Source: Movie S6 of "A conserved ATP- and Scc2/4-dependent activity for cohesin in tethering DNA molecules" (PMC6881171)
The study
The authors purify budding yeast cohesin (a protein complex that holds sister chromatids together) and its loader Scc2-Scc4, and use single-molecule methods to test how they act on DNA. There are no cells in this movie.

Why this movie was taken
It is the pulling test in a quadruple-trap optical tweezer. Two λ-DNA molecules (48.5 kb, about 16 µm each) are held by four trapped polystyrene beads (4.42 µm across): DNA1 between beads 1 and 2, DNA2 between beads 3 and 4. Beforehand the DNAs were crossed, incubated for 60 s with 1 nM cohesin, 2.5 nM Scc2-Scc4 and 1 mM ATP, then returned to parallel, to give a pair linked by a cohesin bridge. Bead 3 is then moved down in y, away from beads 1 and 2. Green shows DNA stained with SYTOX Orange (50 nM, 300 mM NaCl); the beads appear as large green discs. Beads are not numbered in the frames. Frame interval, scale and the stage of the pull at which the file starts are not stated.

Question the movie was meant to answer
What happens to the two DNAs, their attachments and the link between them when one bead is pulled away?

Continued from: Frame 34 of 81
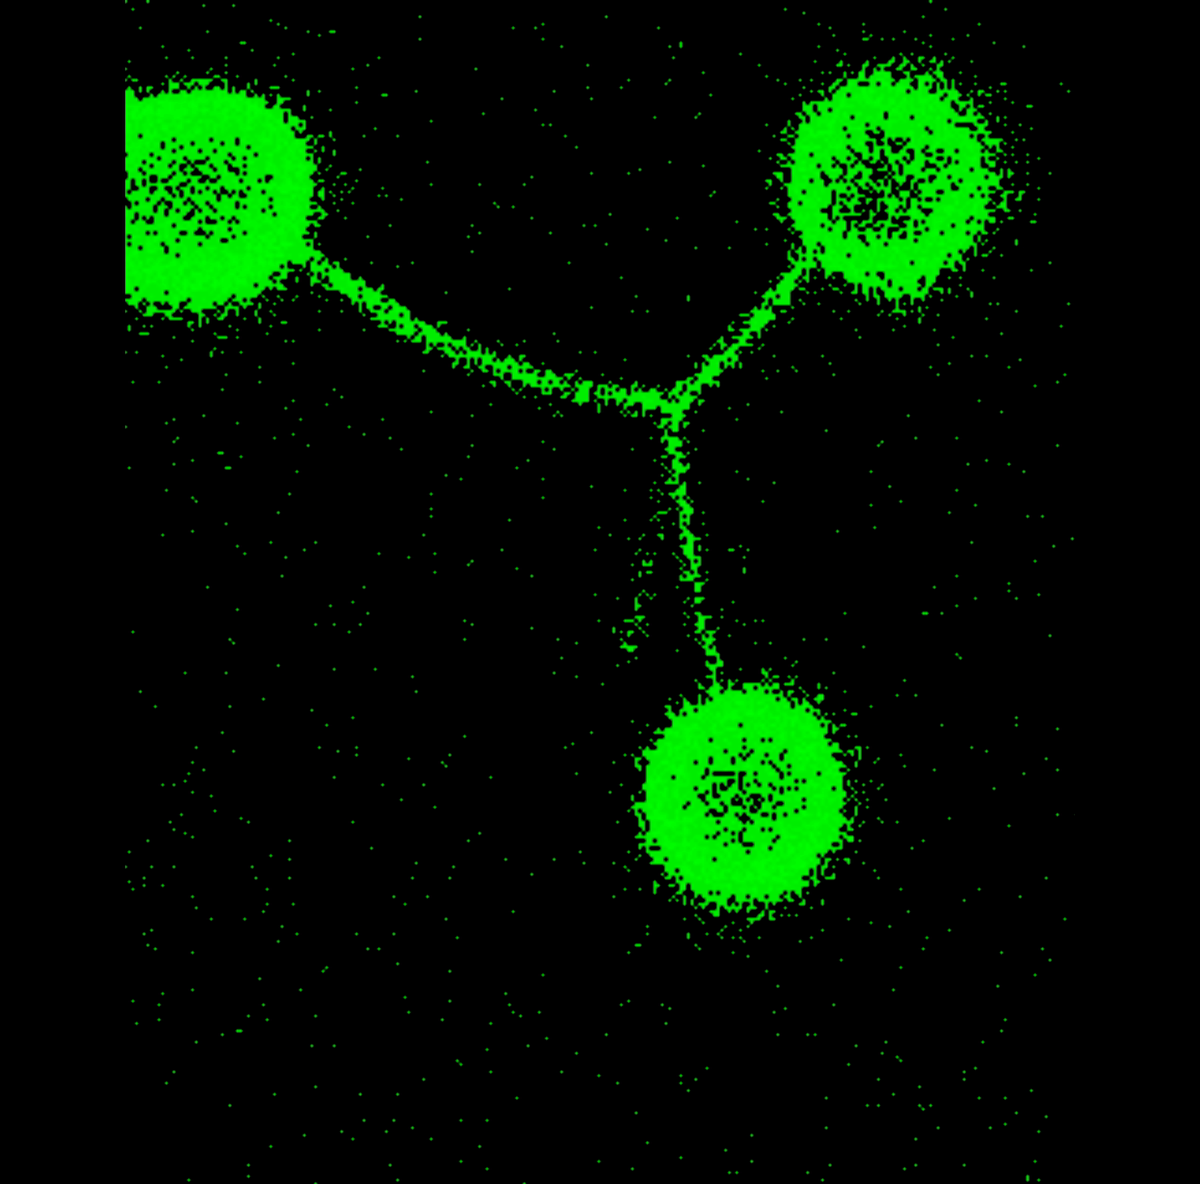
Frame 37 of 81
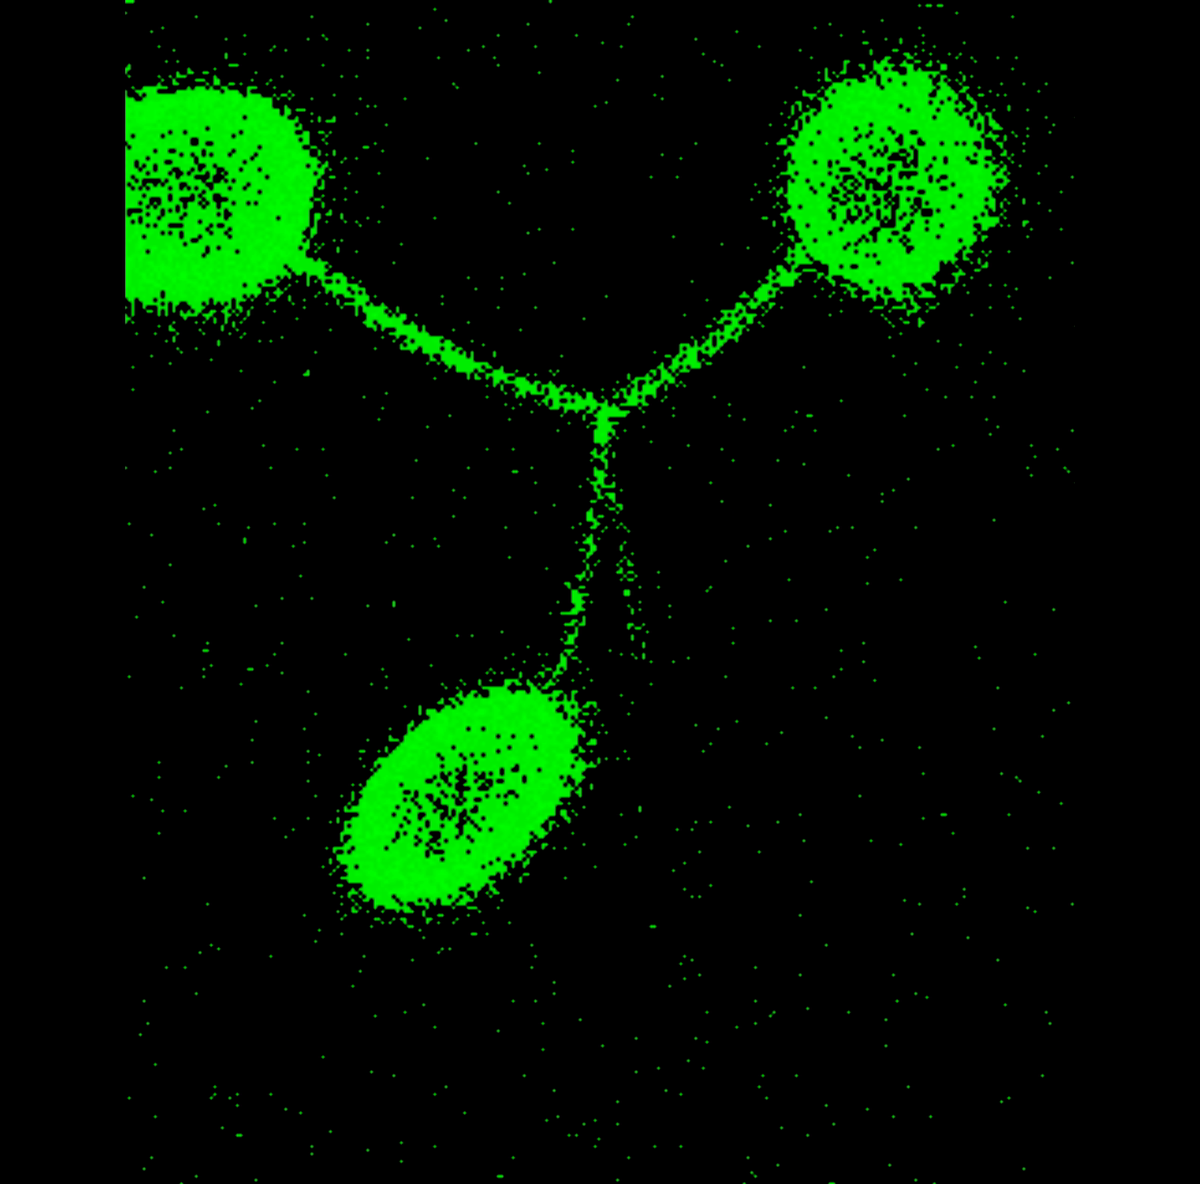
The link is probably sliding along DNA1, towed by DNA2 without letting go. DNA2's remaining bead travels about 6 µm farther left and the junction follows by about 1.5 µm. The bead's slanted outline fits it still moving while it was being scanned. DNA1's left arm loses about 1.2 µm of span and its right arm gains almost as much, about 1.1 µm. A link fixed on DNA1 should leave the shortened left arm slacker and more bowed, yet that arm looks straighter. This weakens slack redistribution and favours DNA1 passing through the link from the left arm to the right, as a cohesin ring could allow; a loose entanglement could do the same.

DNA2's attached arm keeps nearly the same span, about 6 µm, and curves gently, suggesting that little force moves the link. The free arm, still about 5 µm, now lies on the other side of the attached arm. Its tip has barely moved, so it probably trails by viscous drag, with no clear sign of DNA2 slipping here. The three visible attachments hold.

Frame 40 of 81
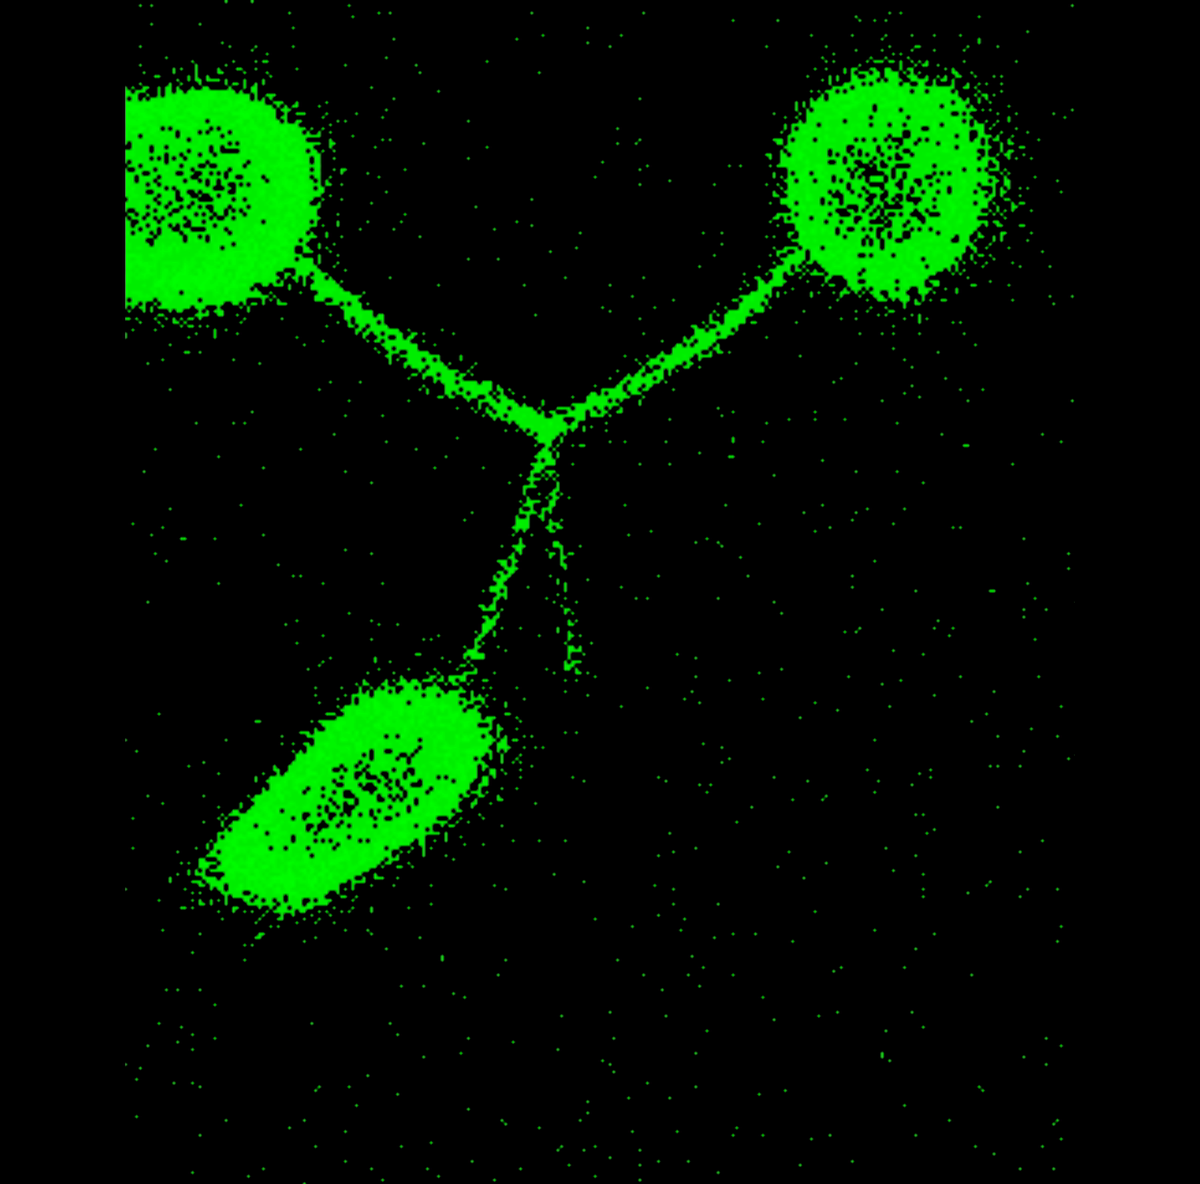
The link keeps sliding along DNA1, and DNA2 tows it without slipping through it. As DNA2's bead moves about 2 µm farther left, the junction follows by about 1.2 µm and reaches roughly the middle of DNA1. DNA1's left arm loses about 0.8 µm of span and its right arm gains about 1.1 µm. The left arm is again straighter despite being shorter, so DNA is probably passing through the link rather than merely redistributing slack.

DNA2's attached arm straightens at nearly the same span, suggesting slightly more tension. Its free arm stays about 5 µm long, and its tip now travels with the junction, as expected of a passively trailing end. With only drag holding that end back, a very loose wrap should let DNA2 pull out. That it does not suggests the link grips DNA2 more firmly than DNA1 here, which modestly favours a protein bridge, though a tighter tangle remains possible. The three visible bead attachments hold.

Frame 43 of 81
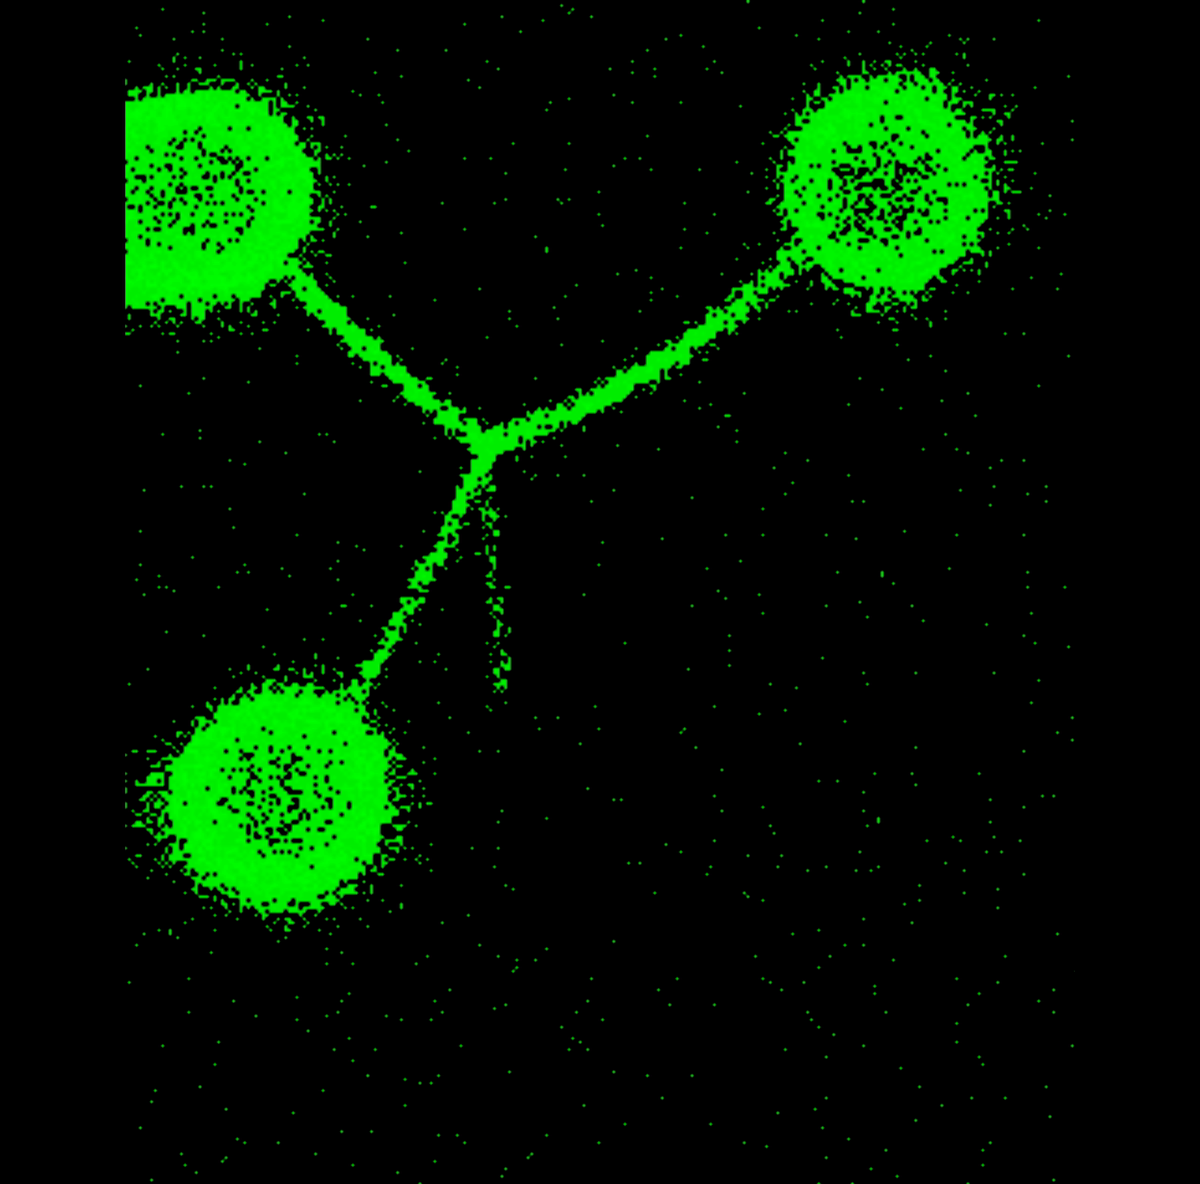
The link has now been towed past the middle of DNA1, still without releasing either DNA. DNA2's bead is round again, so it has probably slowed or stopped. It sits where the last-scanned edge of its slanted outline ended before, so some of the junction's roughly 1.3 µm shift may be catch-up with that earlier motion.

DNA1's left arm loses about 0.8 µm of span, yet stays nearly straight, while its right arm gains about 1.2 µm and remains bowed. Continued passage of DNA1 through the link explains this best, although the arm slack is not measured directly; the combined span grows by about 0.4 µm, so some slack is being drawn out as well.

DNA2's attached arm also spans about 0.4 µm more and looks more continuous, probably because it wobbles less under higher tension. Its free arm remains about 5 µm long and travels with the junction, again showing no slip along DNA2. All three visible attachments hold; a tight tangle remains possible.

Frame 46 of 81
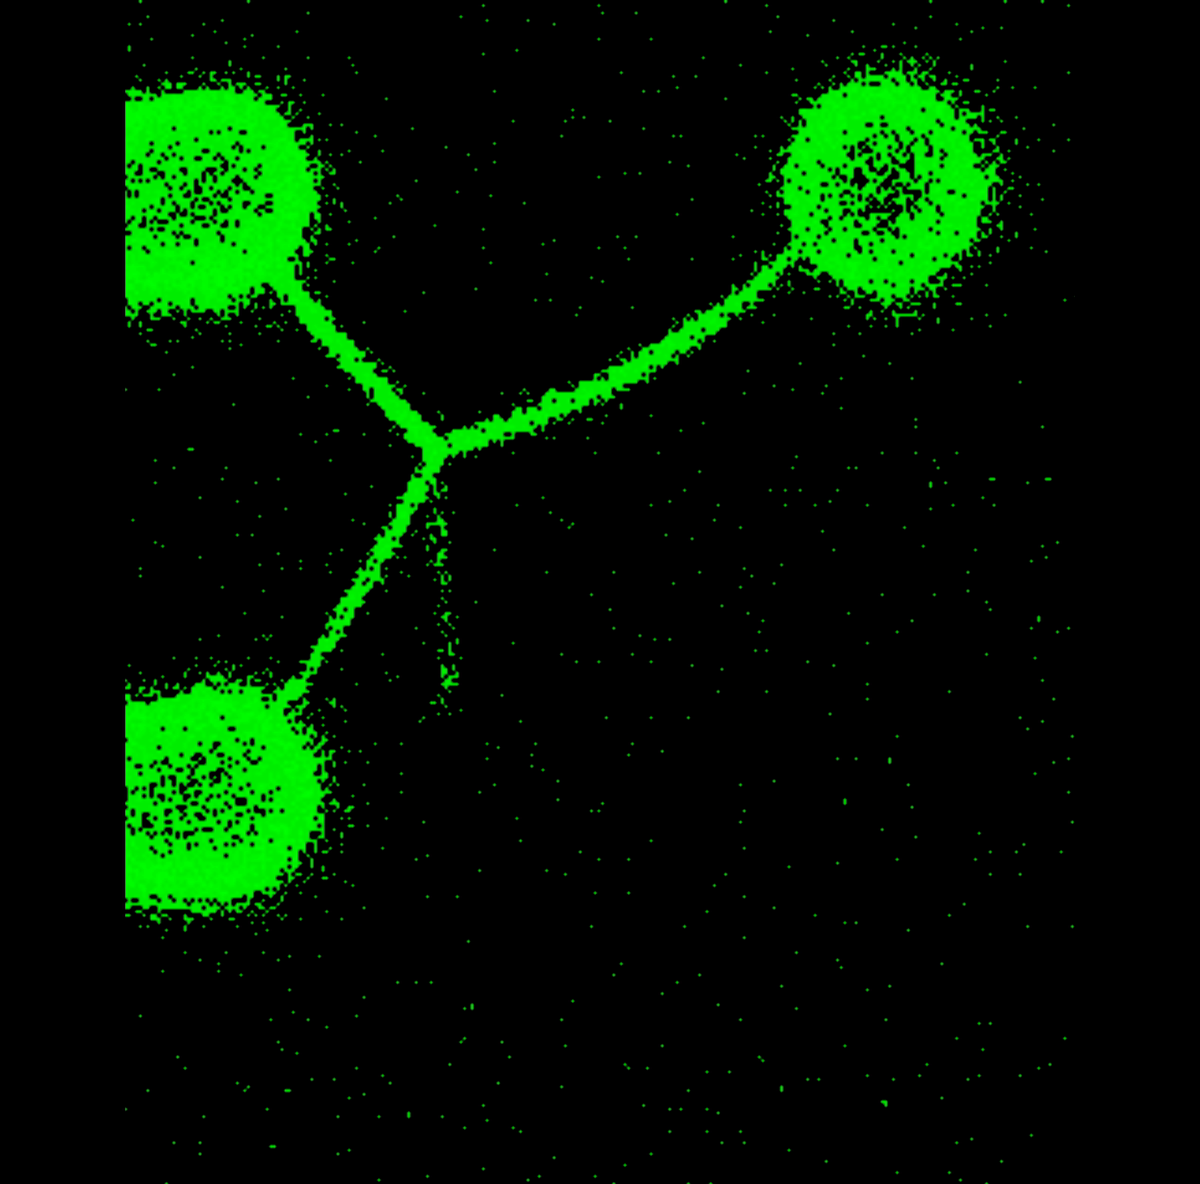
The link is still sliding along DNA1, and DNA2's bead is pulling it toward DNA1's left-hand bead. That bead moves another 1.4 µm or so leftward, so the stop I inferred last time was at most a pause. The junction follows by about 1 µm at nearly constant height. DNA1's left arm loses roughly 0.7 µm of span but stays straight, and the bowed right arm gains about 0.8 µm, again favouring transfer of DNA1 through the link.

The angles at the junction fit this: force balance roughly requires the right arm to pull somewhat harder than the left, as friction in a sliding link would produce. The right arm's bow probably reflects flow on a longer span.

DNA2's attached arm gains about 0.3 µm and looks straighter and more continuous, while its free arm stays near 5 µm. Tension therefore probably removed slack without slip. All three visible attachments hold; a tight tangle remains possible.

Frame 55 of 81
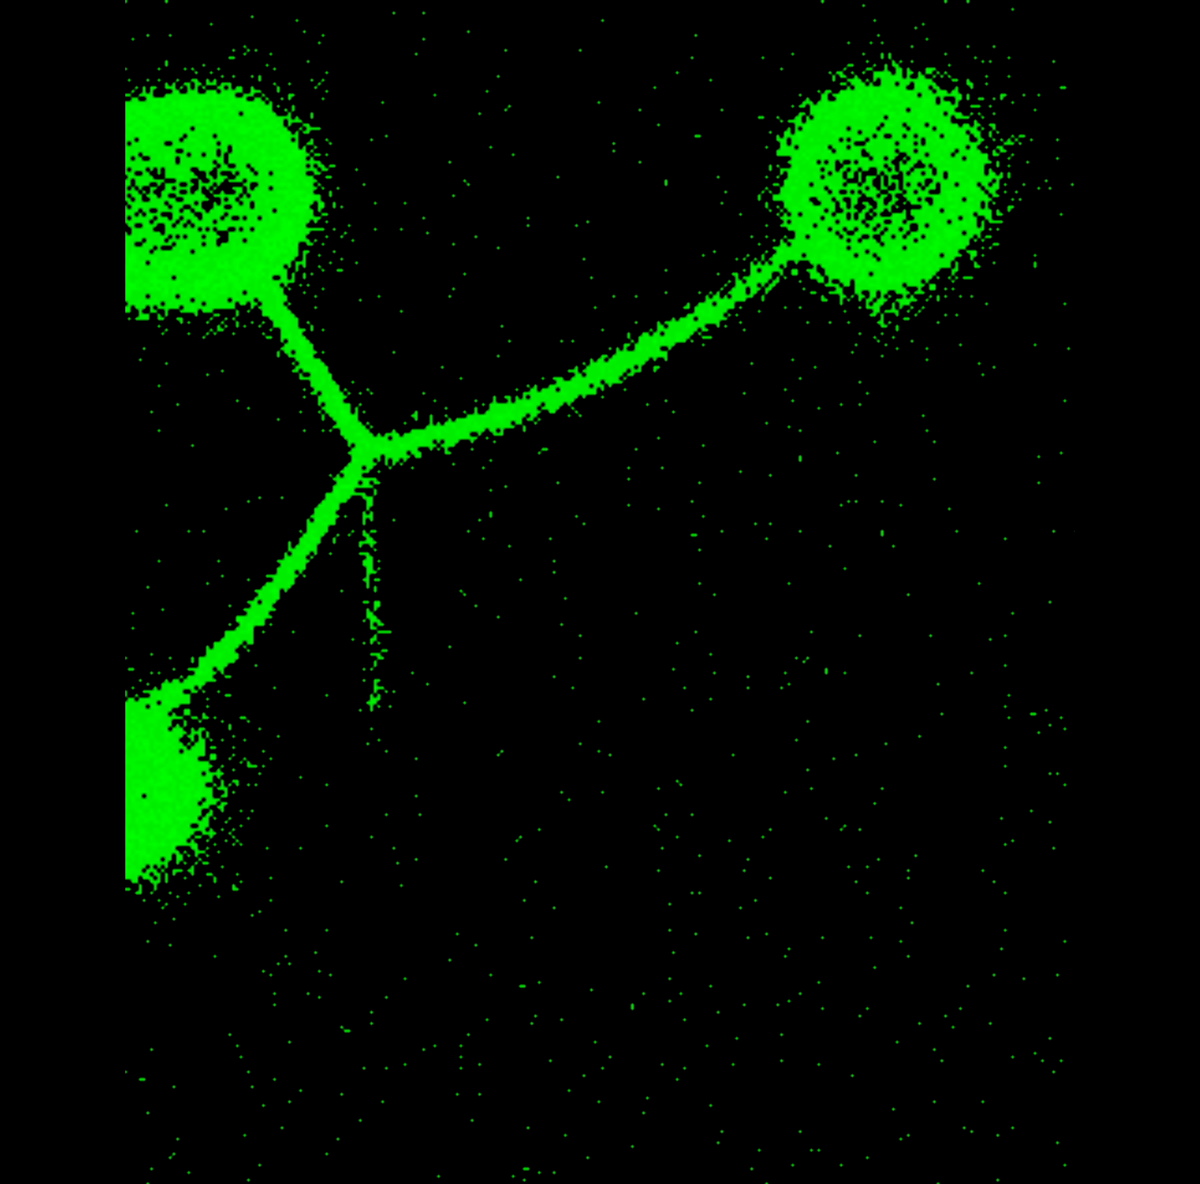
The link keeps sliding along DNA1 toward its left-hand bead. Its movement largely follows the pull: the junction drifts only about 0.5 µm while DNA2's bead is still or creeping, then shifts roughly 0.9 µm when that bead moves nearly 2 µm farther left. DNA1's left arm loses about 0.8 µm of span and remains straight, while its right arm gains about 1.3 µm. The left arm's loss fits DNA passing through the link into the right arm. The combined span also grows by about 0.5 µm, so rising tension is drawing out slack in DNA1 too.

DNA2's attached arm spans about 0.4 µm more, gained late, and looks brighter. It probably gives up stored slack under greater tension, because the free arm remains about 5 to 5.5 µm long and shows no slip through the link. The attached arm bows, perhaps from flow or from bead motion during the scan.

All three visible attachments survive. Durable grip on DNA2 with movement along DNA1 suits a cohesin bridge, but a tight tangle remains possible.

